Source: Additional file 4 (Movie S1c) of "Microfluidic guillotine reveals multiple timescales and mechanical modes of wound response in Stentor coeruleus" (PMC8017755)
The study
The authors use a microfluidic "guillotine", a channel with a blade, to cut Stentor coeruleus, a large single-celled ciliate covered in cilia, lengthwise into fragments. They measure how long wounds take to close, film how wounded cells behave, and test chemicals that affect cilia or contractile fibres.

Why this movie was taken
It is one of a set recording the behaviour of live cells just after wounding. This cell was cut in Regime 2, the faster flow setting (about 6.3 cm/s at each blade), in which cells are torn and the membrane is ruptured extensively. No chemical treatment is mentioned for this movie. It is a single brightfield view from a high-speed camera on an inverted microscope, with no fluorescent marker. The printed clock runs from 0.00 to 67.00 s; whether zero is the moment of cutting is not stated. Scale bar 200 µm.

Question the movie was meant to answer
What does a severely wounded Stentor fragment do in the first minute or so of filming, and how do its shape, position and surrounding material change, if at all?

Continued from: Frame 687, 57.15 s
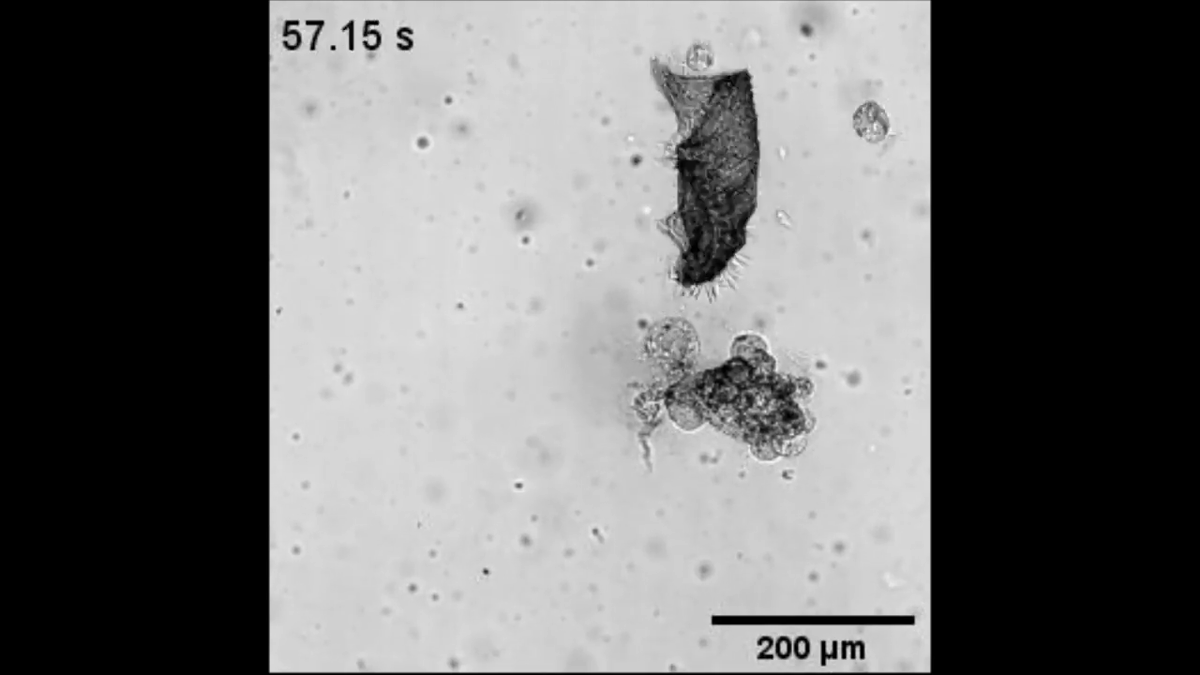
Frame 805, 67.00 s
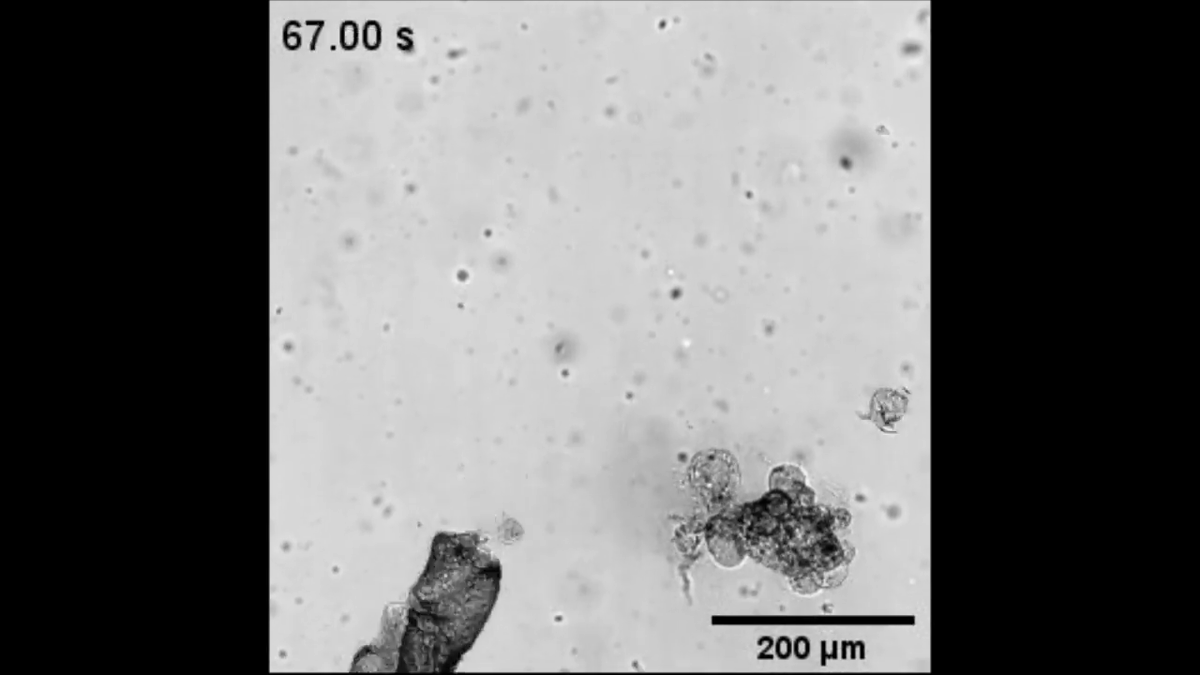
The main cortical body has stopped spinning in place and now swims, leaving its spilled cytoplasm behind. The view shifts and loses it from about 59.5 to 60.7 s, but it returns beside the sac and keeps turning there until about 63.3 s. It then tips sideways and leaves. Measured against the lobe, it travels roughly 340 µm in the next 3 s, about 150 µm of that in one second near the end, along a curved, swinging path.

No thread is visible behind it, so loss of the last attachment is a likely trigger. Release alone does not explain its heading, because the ciliated end that faced the sac now leads, whereas that end trailed while the body drew the neck out. Intact Stentor sometimes swim backward (PMC9663998), so a changed ciliary beat is possible. The body's faces still follow one another in the same order, however, so its spin has kept its direction and gives no independent sign of reversal. Turns have slowed to about 1.3 s.

The trailing flap and gaping concave side show that swimming does not require a visibly closed wound. The small bleb follows on a thin strand, confirming attachment. The tag has travelled about 140 µm, still turning, while the sac and blebbed lobe stay put, barely changed.

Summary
A giant Stentor depends on its cortex: ciliary rows over microtubule bundles supply thrust, and the surface confines the cytoplasm. Here cortex and cytoplasm part company while the cortex keeps working.

At 0-1 s, a compact, probably contracted cortical body sits against a smooth lobe of spilled cytoplasm, and the joined pieces turn slowly. Between about 4 and 7 s the cortex opens out and moves nearly 90 µm, drawing out a granular bridge, while the lobe blebs. It then rests until about 16 s, tips over the bridge, folds narrower and starts to spin at about 20 s. Turns shorten from roughly 1.7 s to 0.85 s. The bridge becomes a neck about 10 µm wide by 21 s and a hair-thin thread by 34.15 s, leaving a rounded sac. The body spins beside the sac, probably still tethered, until about 63.3 s, then swims off with its concave side still gaping. A detached scrap of cortex also rounds up and travels, probably on its own cilia.

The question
The movie answers the question partly. It clearly shows that a badly torn fragment stays motile, changes shape, separates from much of its spilled cytoplasm and swims away. Compare 0.65, 12.15 and 23.30 s for stretching and narrowing, 34.15 and 46.15 s for spinning on a fine thread, and 67.00 s for swimming. The lobe is not taken back into the body. In another Regime 2 fragment from the same study, a similar pale lobe shortens against the body within about 10 s.

It does not show whether the membrane reseals, because brightfield cannot distinguish membrane from gelled cytoplasm. Ciliary force is the likely cause of separation, but it is not tested here. The moment the thread parts is not resolved, the time since cutting is unknown, and this is one cell.

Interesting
1. The bridge thins to a neck just as the body tips over and starts to spin, and turning speeds up while the body remains beside the sac. The cell may twist and pull off damaged cytoplasm. The order is well supported and the cause moderately so. Turns slow to about 1.3 s once it swims, so escape from drag alone does not explain the earlier speeding up. Inhibiting cilia, or tracking thread twist in 3D at high speed, would test it.

2. The small cortical tag rounds up and keeps moving after detaching. Its basal bodies, local ATP supply and surface closure may work without the main body. I am fairly confident of its motility but not of sealing, or of whether it contains a nucleus. Staining for DNA, adding a membrane-impermeant dye and following its survival would help.

3. The body draws away from the sac with one end leading, spins at the end of its thread, then swims with the opposite end leading. Loss of the thread probably frees it, but the change of leading end also needs a change in thrust. Ciliary reversal is possible, although the spin keeps its direction. The switch of end is fairly clear, the mechanism speculative. Calcium imaging, ciliary tracking and cutting the thread would separate these.

